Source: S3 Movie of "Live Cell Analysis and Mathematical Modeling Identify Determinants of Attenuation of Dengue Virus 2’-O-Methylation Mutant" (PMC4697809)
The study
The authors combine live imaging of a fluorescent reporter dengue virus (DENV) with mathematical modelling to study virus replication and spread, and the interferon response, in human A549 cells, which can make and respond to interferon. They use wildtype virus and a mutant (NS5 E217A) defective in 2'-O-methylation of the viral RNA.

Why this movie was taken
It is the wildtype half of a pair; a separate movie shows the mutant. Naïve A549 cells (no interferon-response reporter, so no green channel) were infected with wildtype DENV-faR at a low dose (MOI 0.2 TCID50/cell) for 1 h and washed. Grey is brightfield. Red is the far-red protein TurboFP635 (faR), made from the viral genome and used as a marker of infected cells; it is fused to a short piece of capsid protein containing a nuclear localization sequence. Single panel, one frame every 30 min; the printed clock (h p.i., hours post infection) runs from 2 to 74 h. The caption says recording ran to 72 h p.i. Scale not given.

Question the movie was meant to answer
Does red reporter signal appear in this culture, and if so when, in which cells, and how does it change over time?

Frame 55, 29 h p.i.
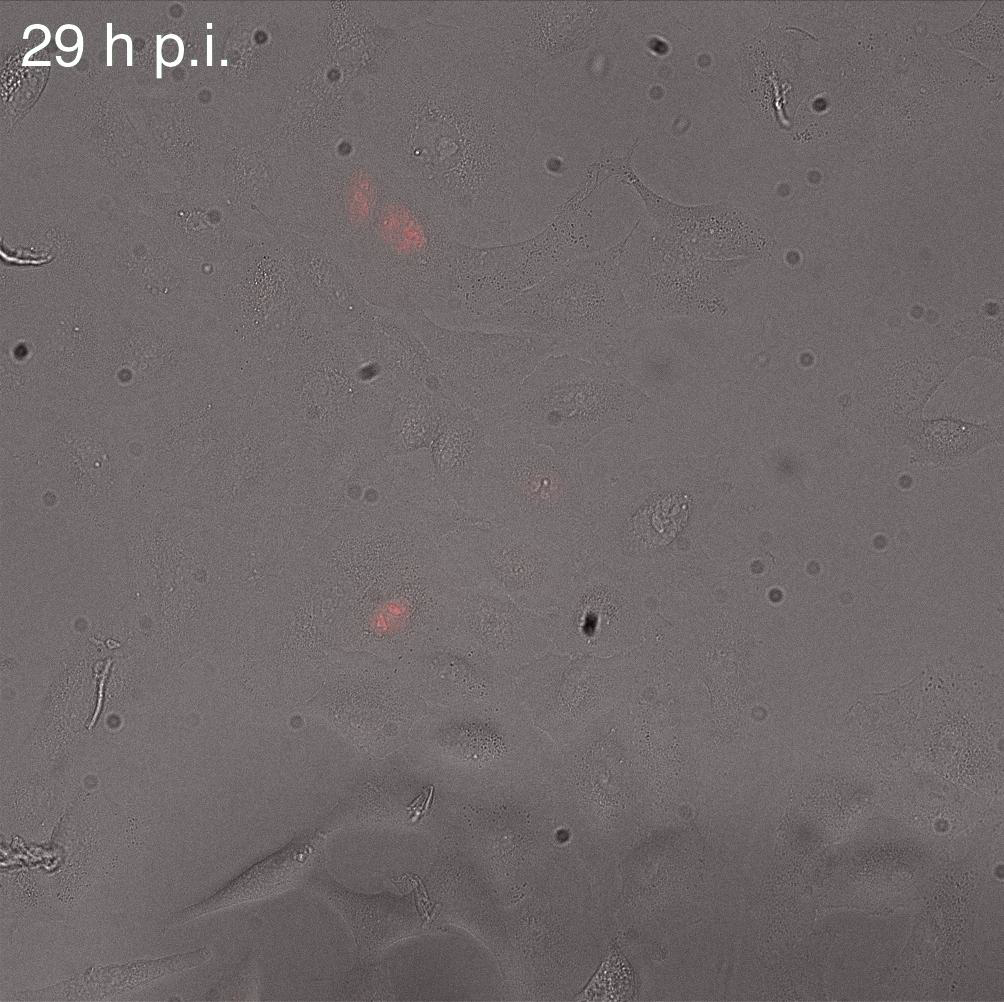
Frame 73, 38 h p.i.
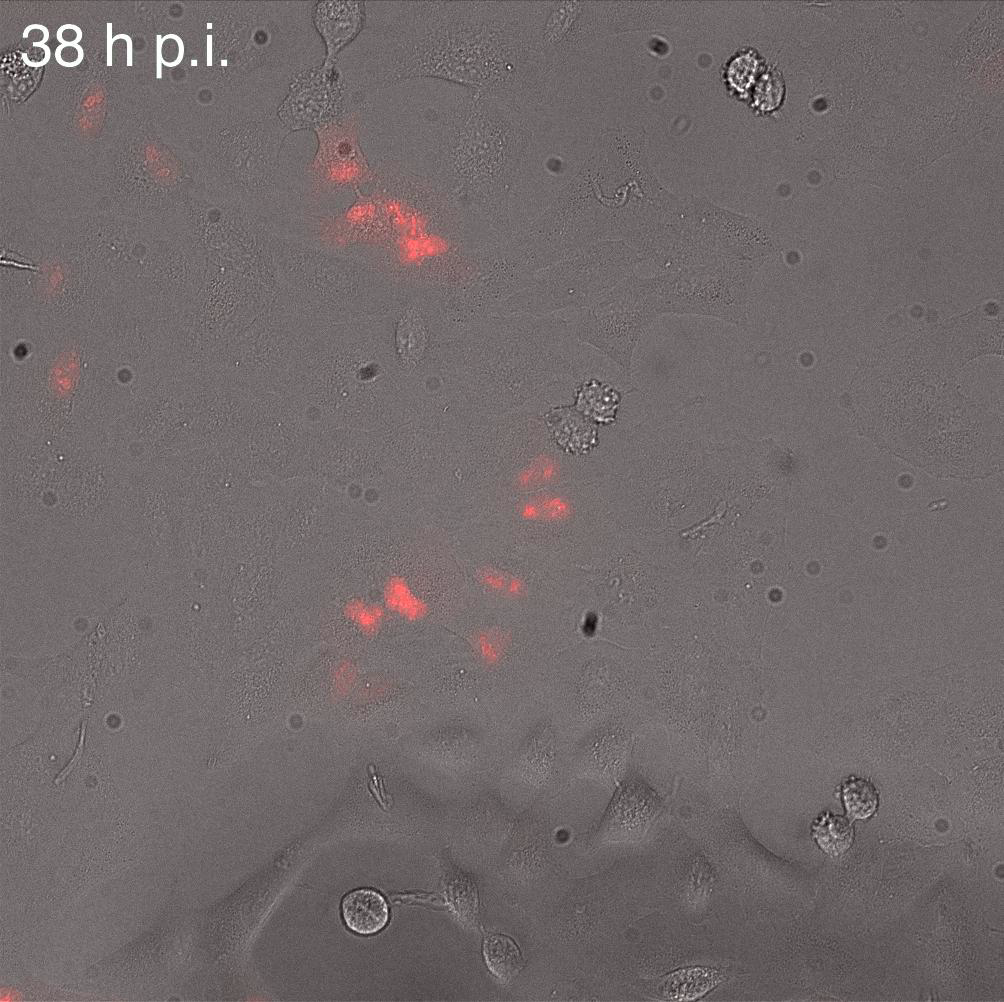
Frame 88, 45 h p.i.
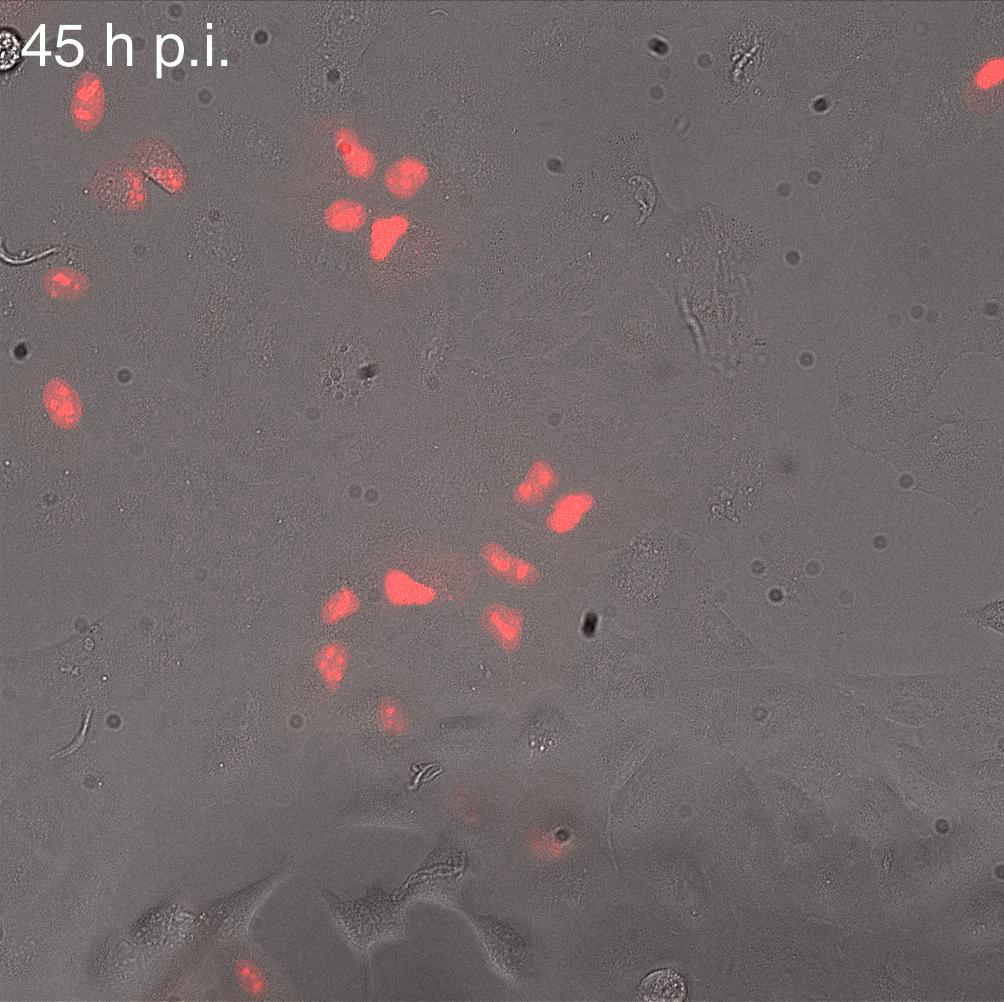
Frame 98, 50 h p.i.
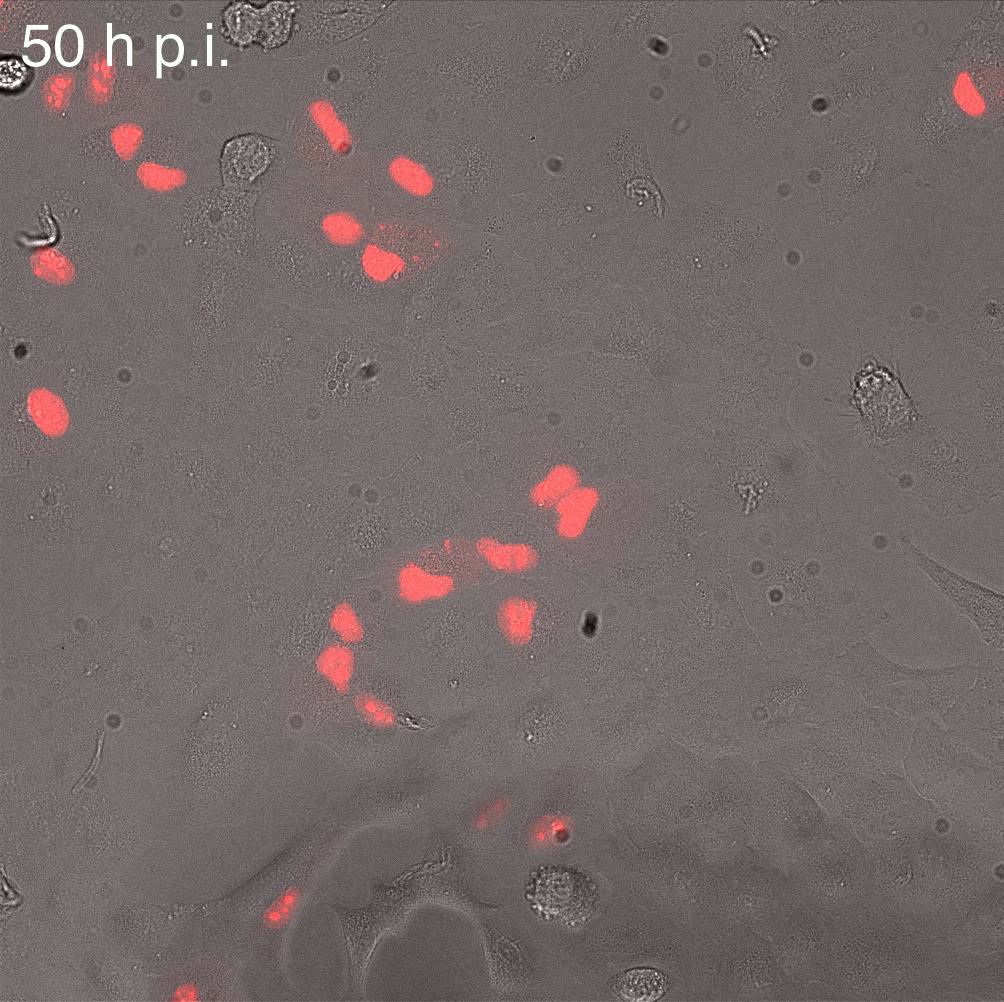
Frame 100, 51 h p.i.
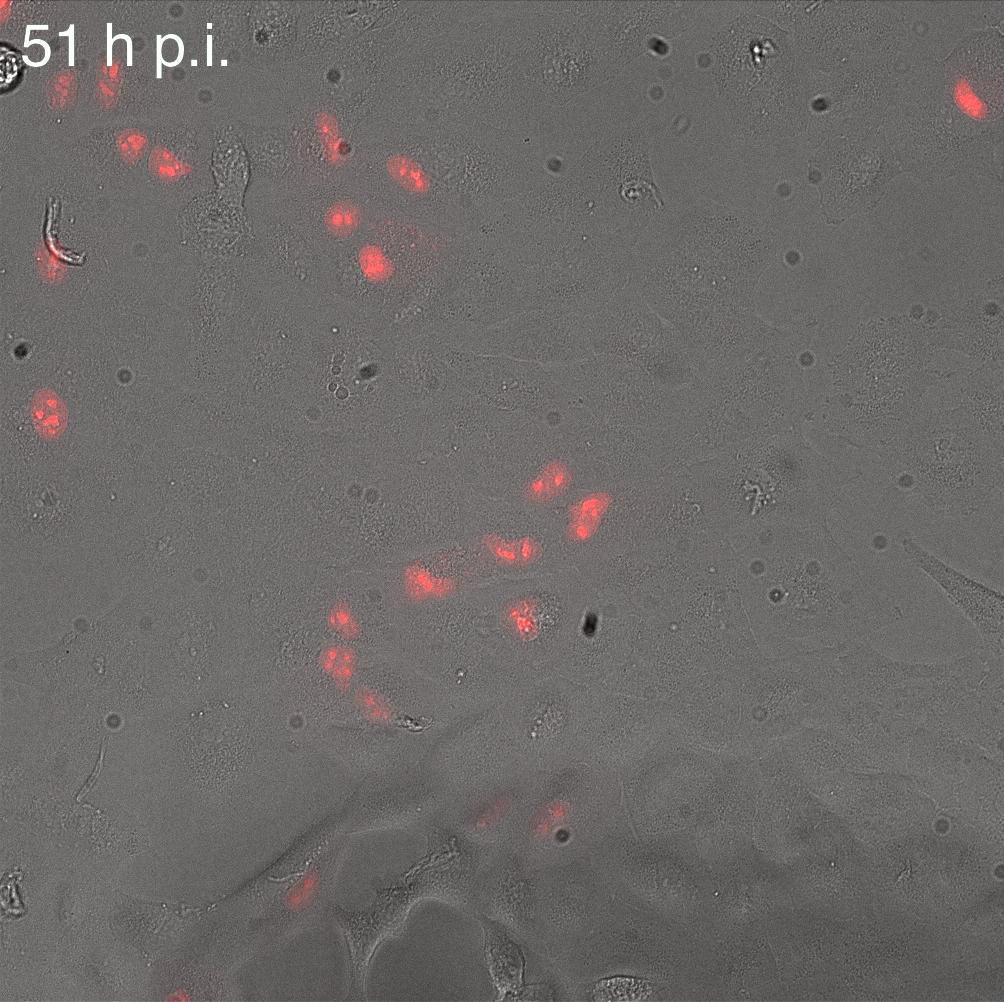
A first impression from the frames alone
Sisters share fate: two faint founders' daughters all divide again, while the earliest-positive founders' daughters never do and mostly die. Following nuclei by position, the three founders detectable by 23-24 h each divided once (about 32-38 h). I see no second division among their six daughters, and four of them account for the first four clear deaths (about 53, 57-59, 60-61 and 61 h). The two fainter founders divided in the same window, but all four of their daughters appear to divide again: one sister pair within about an hour of each other at 53-54 h, the other pair at 61-62 h and 66-67 h. The two daughters of the bright lower founder die within about 3-4 h of each other. Deaths fall roughly when a second mitosis would have been due, so cells may be failing at or before mitotic entry, or infection age may set both arrest and death. The sixth founder is a counterexample to a pure load rule: it started faint, yet its daughters did not visibly divide again and one died at 69-70 h. The notes describe loaded cells dividing and dying side by side but do not resolve this by lineage.

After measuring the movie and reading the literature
Early-lit infected cells' daughters did not divide again
In one dengue-infected culture, daughters of two later-lighting cells divided again (4 of 4) while daughters of the three earliest-lighting cells did not (0 of 6), but a third later-lighting cell's daughters also did not (0 of 2), sisters often differed in whether they died, and six families cannot show a cause.

The division part of the first reader's account holds in this one field. Red appears at about 23-24.5 h in three founders and 27.5-31 h in three others. All six divide once, between about 30 and 38 h. Both daughters of F2 divide again near 54 h with visible plates; both daughters of F1 at about 61.5 and 66.5 h, the first less clearly. None of six daughters of the earliest founders does so, nor do the two from the sixth, late and faint founder. Four of the six early-founder daughters die between 52.5 and 61.5 h.

The headline must be narrowed. Sisters agree on dividing in six families of six (five if the doubtful F1 event is dropped), but on death in only one of four non-dividing pairs. A granddaughter in a dividing family also dies. The early/late association alone has a chance of 0.20, and the sister agreement, 0.03, is a post hoc figure. Ordinary sister correlation, reported in A549 pedigrees under a toxin and in colon cancer cells, could produce it.

The cause is untested. No uninfected cycle time was measured here and there is no cell-cycle marker. Reporter at 51 h does not separate the groups, though bright nuclei approach the display ceiling. Before the first mitosis, however, the early founders were clearly brighter, so early load and onset time cannot be separated; the sixth family fits neither rule. Heavy label does not by itself forbid mitosis: a saturated left-edge cell divided at about 56 h and a bright S1 founder at frame 77. Age is not a clean threshold, since F1's daughters divided 34 and 39 h after onset, overlapping the 29.5-37 h of the early-founder deaths. Deaths come 18-27.5 h after birth, about one cycle, but no plate was seen in dying cells, so failure at mitosis is possible and unshown.

Other movies hardly test it. One S1 founder divides once and not again in sampled frames; S4's divisions are too late; S2 was only surveyed.

The source supplement already says infected cells proliferate less and die faster, and builds this into the model. S11 Fig shows this movie without lineages. What remains new is the family-by-family arrangement in six lineages: a small, largely expected case that would need many fields and a cell-cycle reporter.

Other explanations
1. Chance with six founders, plus ordinary sister correlation (about 20%). For: p=0.20 for early/late; tests are post hoc. Against: four early-founder deaths are clear.
2. Viral load (about 10%). Load at 51 h does not separate the groups. But load around the first mitosis was higher in all three early founders, so an early-load rule cannot be separated from onset time; the faint, non-dividing sixth family (1 of 6) is the counterexample. A saturated left-edge cell still divided, frames 109-111, about 24 h after onset, and so did one bright S1 founder.
3. Failure at mitotic entry or death in mitosis (about 5%). For: deaths 18-27.5 h after birth, near one cycle; one Low daughter stayed rounded about 3 h. Against: no plate seen in the four dying cells; the two surviving upper daughters stay flat and undivided. A bright left cell rounds at frame 141, outcome ambiguous.
4. Phototoxicity or crowding (about 5%). Unlabelled neighbours still divide; damage specific to red cells is not excluded.
5. Swapped identities. Unlikely for division; the upper pairing rests on frames 72-77.

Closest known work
PMC4697809 (source; opened in passages with S11 and supplement): the same effect at population level; no lineages.
PMC6039982 (nearest lineage paper, opened in passages): A549 pedigrees under a toxin; sister sub-trees and death modes correlate. Same cell line, no virus.
PMC6299096 (opened in passages): sister correlation in division time 0.73 and in time to death 0.64 under cisplatin. Here death agreement was poor (1 of 4 pairs), which differs.
Abstract only: PMC3360651 (RSV arrests A549 cell cycle), PMC5180086 (Zika lowers proliferation and disturbs mitosis in neural progenitors), PMC9640912 (live single-cell DENV reporter).
Left as new: only the family-by-family arrangement of second divisions and deaths in six DENV-infected lineages of one field.

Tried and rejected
Load at 51 h as a simple rule: not supported (weak test). Shared death of sisters: 3 of 4 non-dividing pairs discordant by 74 h. Ancestry of the two upper founders before red onset could not be resolved. Two later upper-left founders divided at about 45 and 48 h; their daughters showed no second division, but were followed for only 26-29 h, so they do not test it. Left-edge upper cell: onset about 34 h, no division seen before it rounded at frame 141, outcome ambiguous. Periodic dim frames (for example 44, 56, 63, 100, 108, 137) are exposure or focus changes, not biology.

